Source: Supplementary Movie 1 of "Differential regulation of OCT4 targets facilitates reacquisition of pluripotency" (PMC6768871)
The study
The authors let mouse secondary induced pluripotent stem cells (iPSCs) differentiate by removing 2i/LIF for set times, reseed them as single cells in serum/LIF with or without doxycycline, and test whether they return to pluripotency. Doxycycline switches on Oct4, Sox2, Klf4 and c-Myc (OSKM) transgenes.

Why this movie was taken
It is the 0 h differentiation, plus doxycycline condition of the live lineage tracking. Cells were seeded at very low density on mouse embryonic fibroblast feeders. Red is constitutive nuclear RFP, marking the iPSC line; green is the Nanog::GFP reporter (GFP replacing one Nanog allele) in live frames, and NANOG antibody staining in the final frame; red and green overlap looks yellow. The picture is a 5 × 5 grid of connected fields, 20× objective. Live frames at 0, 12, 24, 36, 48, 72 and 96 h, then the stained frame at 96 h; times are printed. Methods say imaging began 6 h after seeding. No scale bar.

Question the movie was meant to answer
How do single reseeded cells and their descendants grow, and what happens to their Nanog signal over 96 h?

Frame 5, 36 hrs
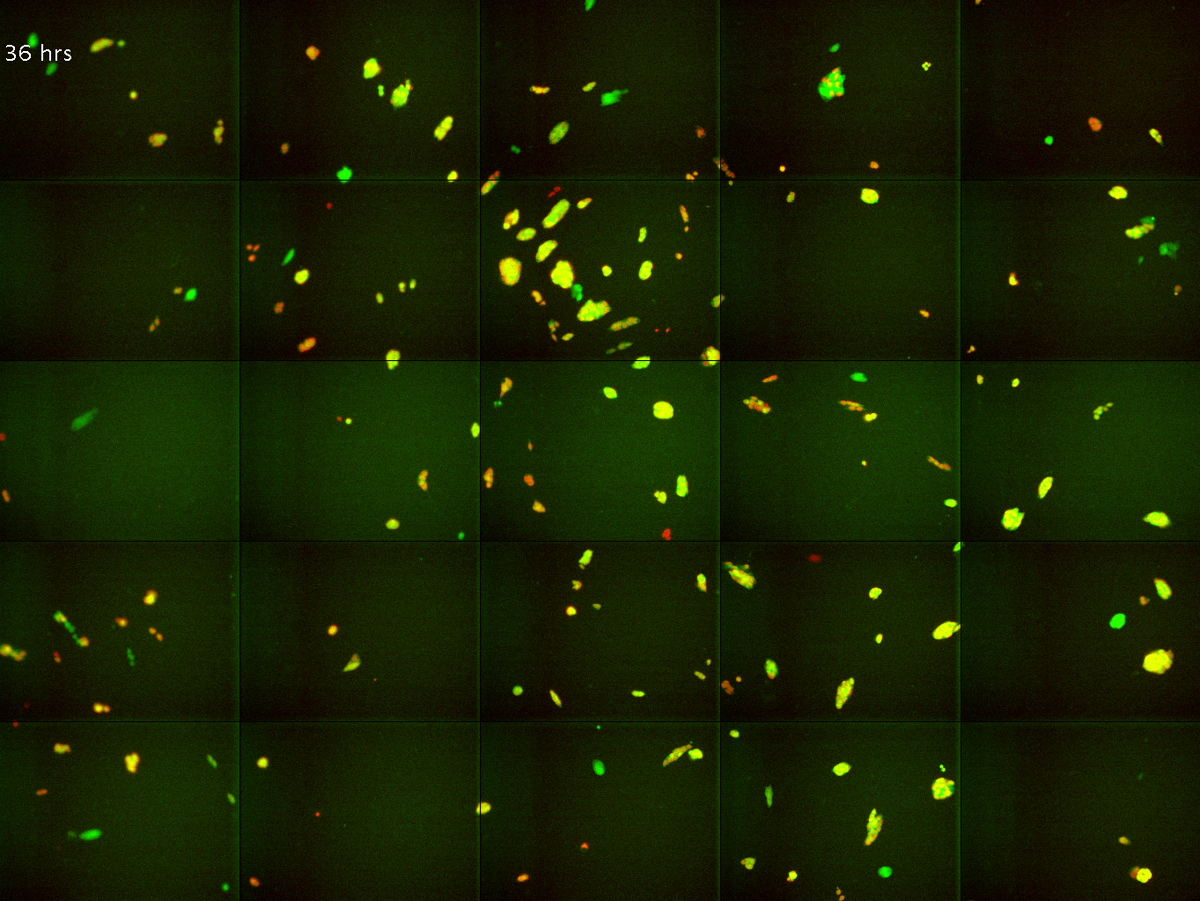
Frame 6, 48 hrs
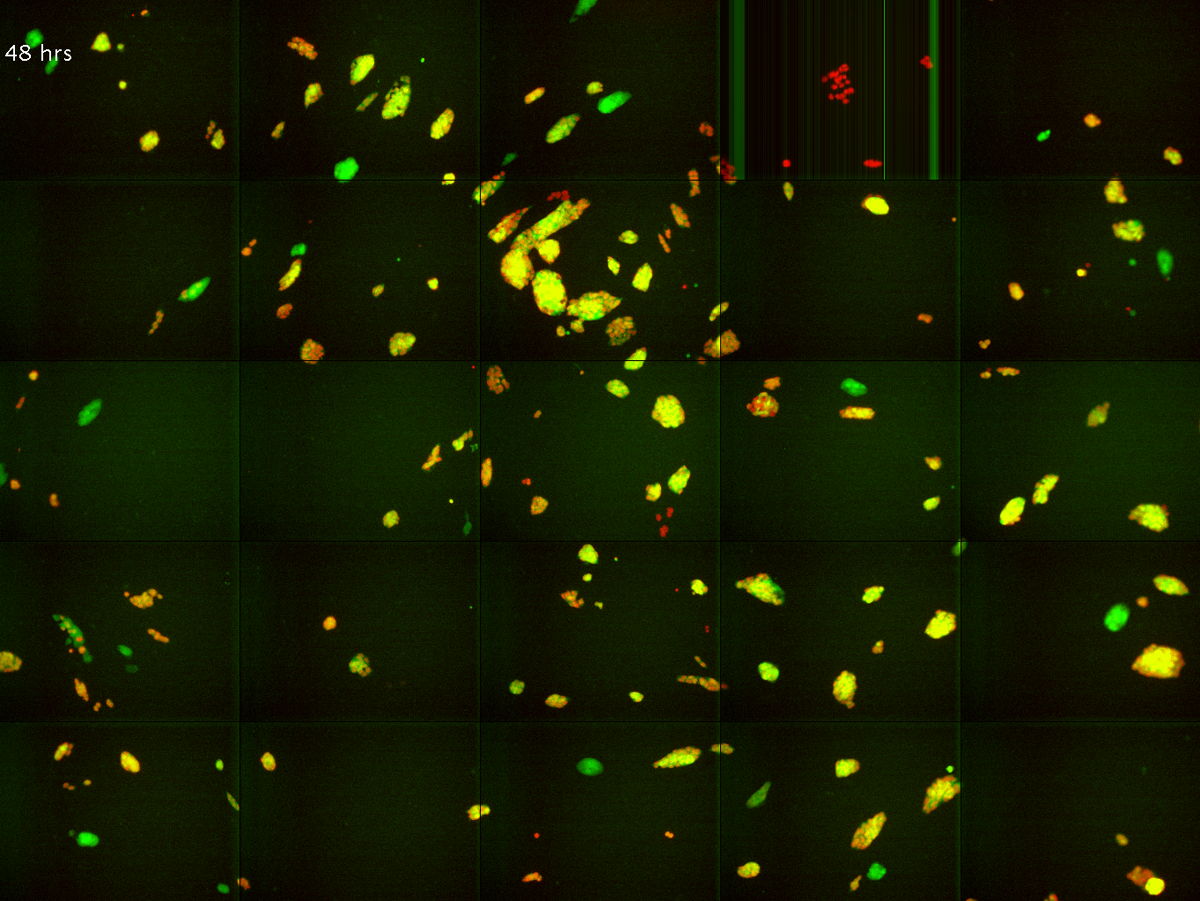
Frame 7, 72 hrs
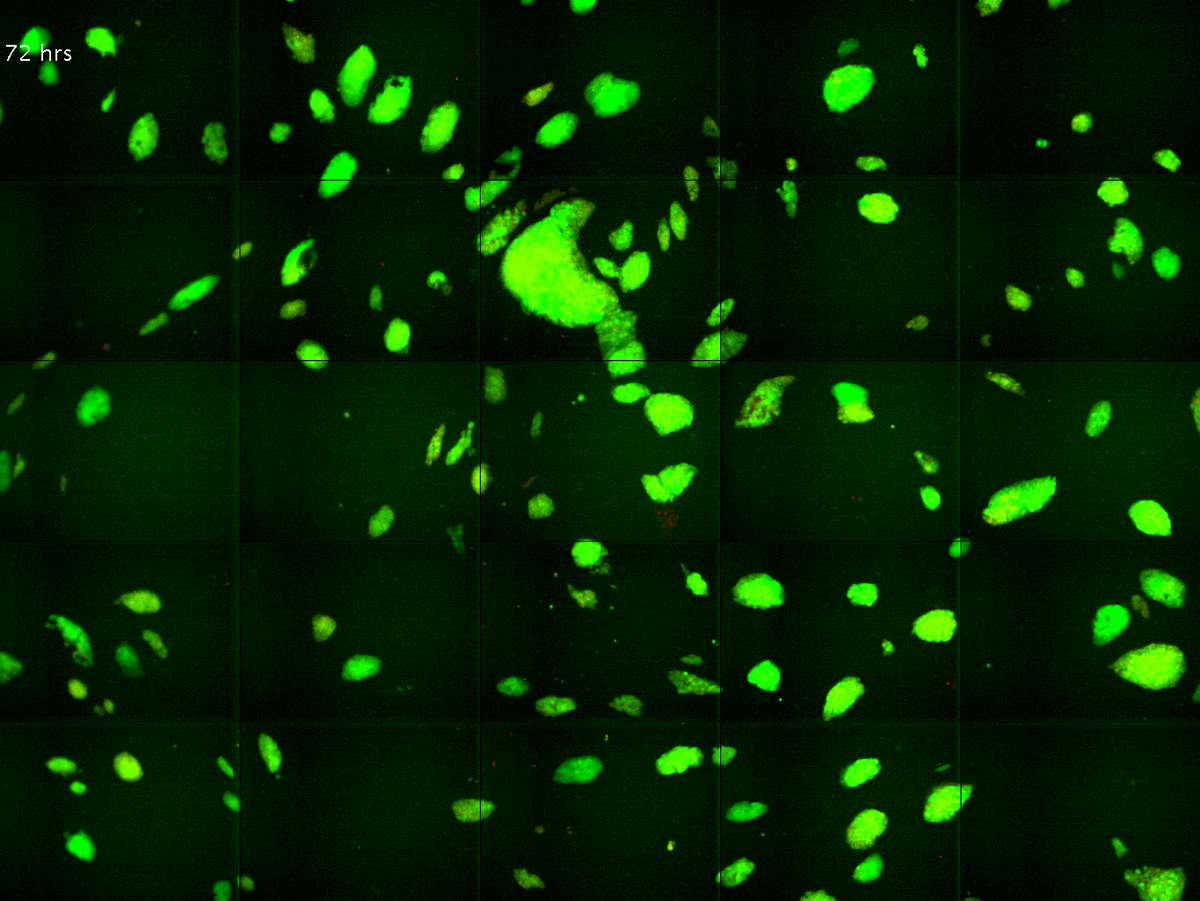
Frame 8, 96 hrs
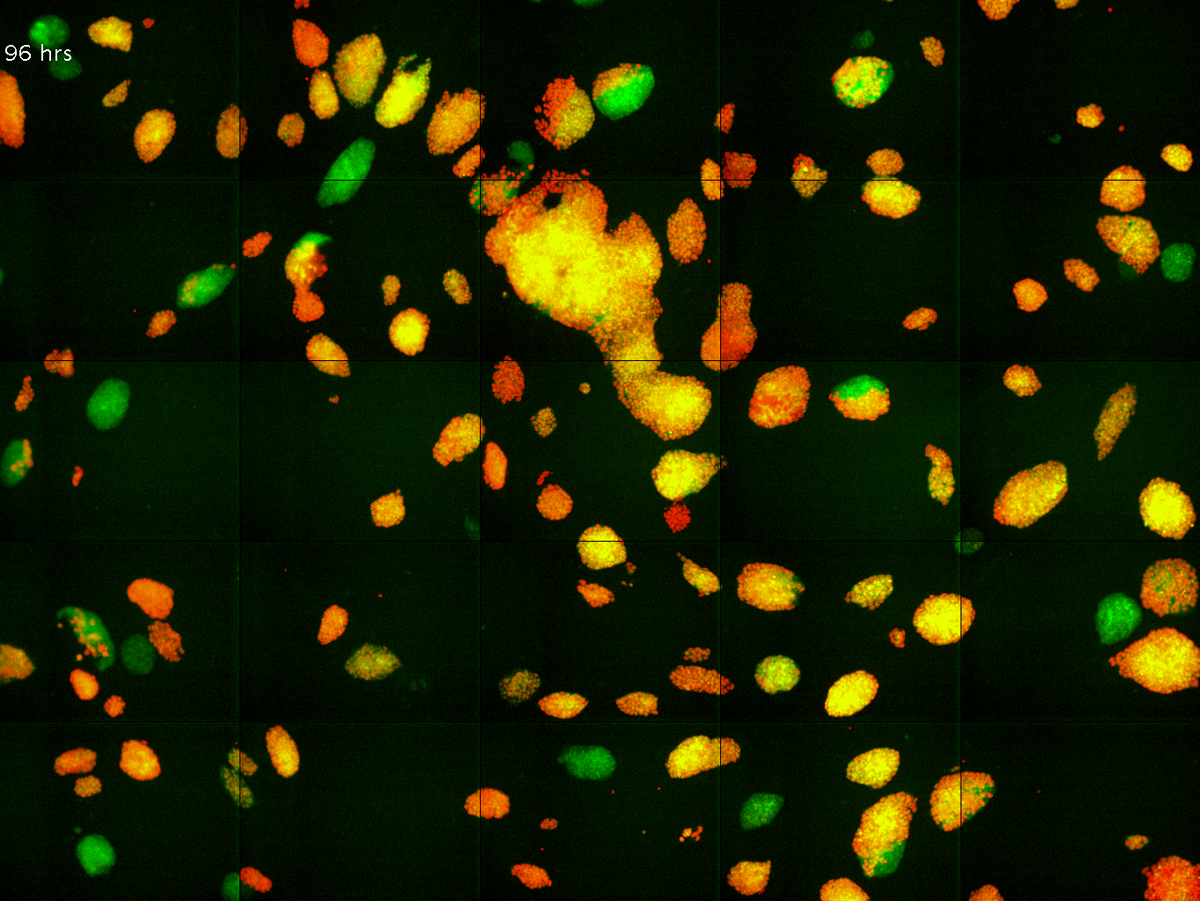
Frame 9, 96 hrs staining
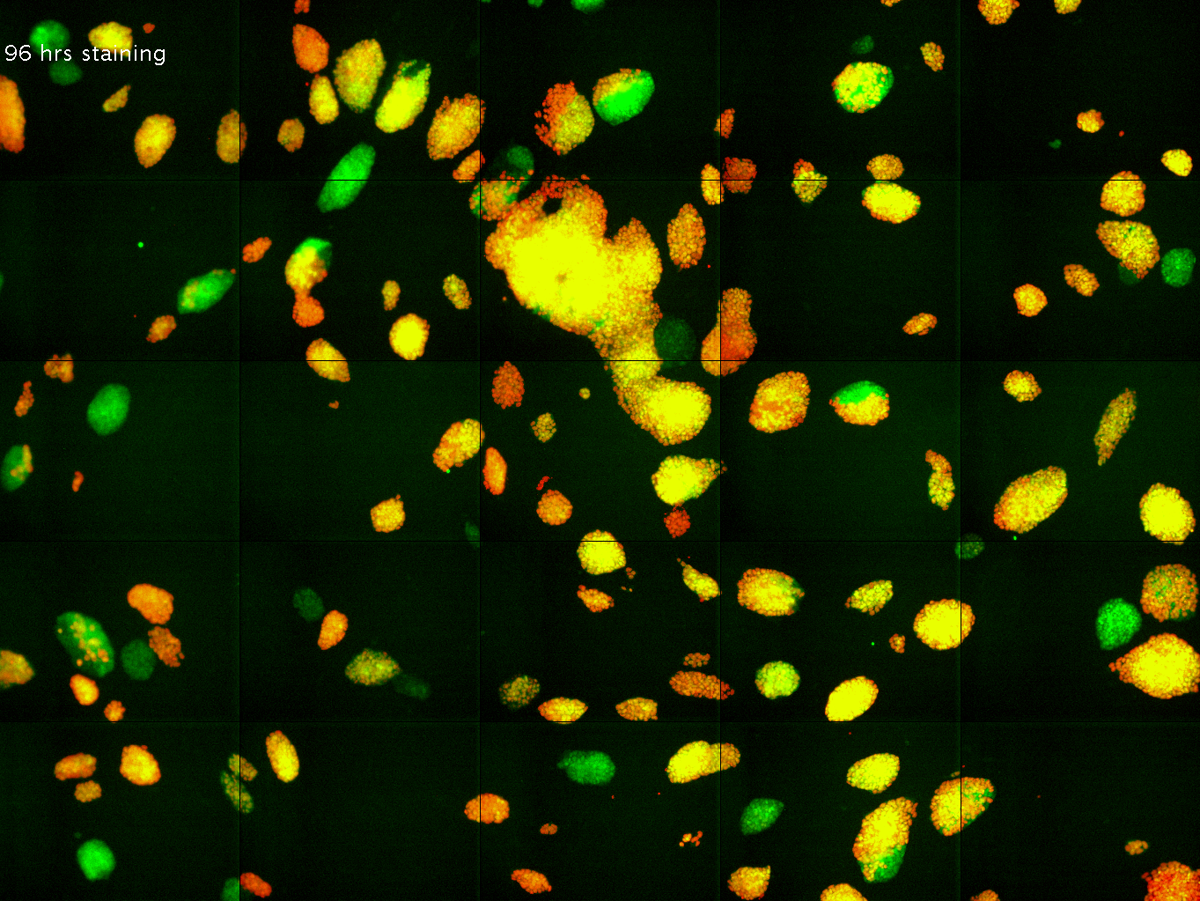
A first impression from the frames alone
A reporter-low group scatters, becomes compact again and keeps growing beside GFP-positive colonies. Seen: the group has almost no GFP throughout, splits into several pieces at 48 h, is a faint patch at 72 h and is one compact cluster of many nuclei at 96 h, with weak green signal after staining. Inference: it could be a proliferative NANOG-low state that does not recover despite serum/LIF and doxycycline, and whose cohesion changes reversibly. A silenced GFP allele with modest NANOG, or poor OSKM induction in this clone, are alternatives.

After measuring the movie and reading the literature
Dimmest stem cell colony still gains some NANOG
The dimmest of 105 measured stem cell colonies loosened at about 48 h, filled in as its cells multiplied, and gained NANOG staining in 17 of 19 resolved nuclei by 96 h, so it is low in NANOG but not lacking it, and it was not seen to pull back together.

This movie follows undifferentiated mouse iPSCs reseeded with LIF and the OSKM genes on. Nearly all colonies show Nanog::GFP. The first reader picked out one that does not, and proposed a NANOG-low state that does not recover and whose cohesion changes reversibly. OCT4, lineage, allele and transgene readouts do not exist here, so the cause cannot be tested. This is one group in one movie.

The reporter-low group is real. From 24 to 72 h its green is 1-4 units above local background, while colonies just above it read 125-200. At 96 h it is the dimmest of 105 colonies, live and after staining. No other GFP-low red object lay within about 60 px from 48 h on, so the 96 h cluster very probably came from the 48 h pieces. Its origin before 24 h is unclear.

The cells do separate between 36 and 48 h. They are not clearly seen to pull back: the footprint grows (366, 464, 655 px), the spread of nuclei stays near 9 px, and resolved nuclei rise from 5 to 19. Division into the gaps is enough. The faint 72 h patch belongs to a frame in which all red is halved. Area growth is 1.65 doublings from 48 to 96 h, against a median of 1.84 in 58 colonies.

NANOG is low but not absent. On staining, 17 of 19 resolved nuclei gain more green than any nucleus in a nearby negative strand, which offers only three usable nuclei. Two edge nuclei gain nothing. The colony reaches 29, about twice what the relation in 20 dim peers predicts (15), yet it remains the lowest-stained of 105. So 'NANOG-low and proliferating' stands; 'does not recover' and 'reversible cohesion' are not supported.

The best reading, about 60%, is a dim, uneven form of the paper's own fate with reporter off and NANOG protein on. A partly differentiating colony remains possible (20%), because the class is said to stain uniformly. In Movie 3, compact GFP-negative groups stain more than loose ones (19 groups). That supports the reading but comes from another condition.

The colony is printed in Supplementary Fig. 1k, while Fig. 2d plots no GFP-negative class for this condition. It may have narrowly passed the GFP threshold; that is inference. Low, reversible Nanog states are known in ES cells (PMC3602340). What is left is a single unremarked exception. Bleaching GFP before staining for NANOG, OCT4 and lineage markers would separate reporter silencing from early differentiation.

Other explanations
1. Proliferating NANOG-low state (first reader). The 'low' and 'proliferating' parts are supported: lowest of 105 after staining, area growth near the median. A stable state that does not recover: about 15%; stain in 17 of 19 nuclei and weak live green at 96 h speak against it, but nothing after 96 h was imaged.
2. Partly differentiating or mixed colony: about 20%. For: separation at 48 h, stained nuclei 6-66, two edge nuclei without gain. Against: the authors' failed lineages are loose NANOG-negative patches. No lineage markers.
3. Poor OSKM induction in this clone: cannot tell. It is not required for NANOG, since 0 h cells without dox are plotted as mostly GFP-positive.
4. Bleed-through, glare or display scaling as the source of the stain gain: about 5%. Red is unchanged, there was no gradient toward the bright colony (r=-0.02 before, 0.16 after), and the gain exceeds the dim-peer line. Less firmly excluded for weak live green at 96 h: inner nuclei are brighter than edge ones, so out-of-focus light may add.
5. Reversible cohesion: about 15%; loosening seen, contraction not.
6. Different cells at 48 and 96 h: about 5%.

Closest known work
Nearest opened: PMC6768871 (source): same system, defines GFP-/ab+ lineages and prints this colony; no such class plotted at 0 h +dox.
PMC3602340 (opened, passages): low-Nanog ES cells can return to high Nanog; Nanog level goes with colony shape; stable GFP can disagree with protein. Differs: no OSKM, and its mismatch is more GFP-positive than NANOG-positive cells, the reverse.
PMC4544010 (opened, passages): Nanog-negative ES cells include many spontaneously differentiating; supports rival 2 in general.
PMC3708867, PMC6213284 (search summaries only): allelic Nanog heterogeneity; Nanog-low cells and Esrrb loss.
Left as new: only one lineage of this known kind in an undifferentiated +dox condition where the paper plots none.

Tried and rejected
Reversible cohesion: no clear contraction.
Failed or slow growth: slightly below median but in range.
72 h faintness as biology: red is halved across the whole frame.
My earlier statement that the stain gain equals the median colony's: weakened, since bright colonies are near saturation; against 20 dim peers the gain is above most (median 14.3).
Earlier strand values of 33-45 came from nuclei touching the colony below; excluded.
Search for spread-then-fill groups: missed the target, not used.
One target mask merged with the colony above; discarded.
Movie 2: printed 72 h and 96 h frames are identical, so growth there cannot be measured.

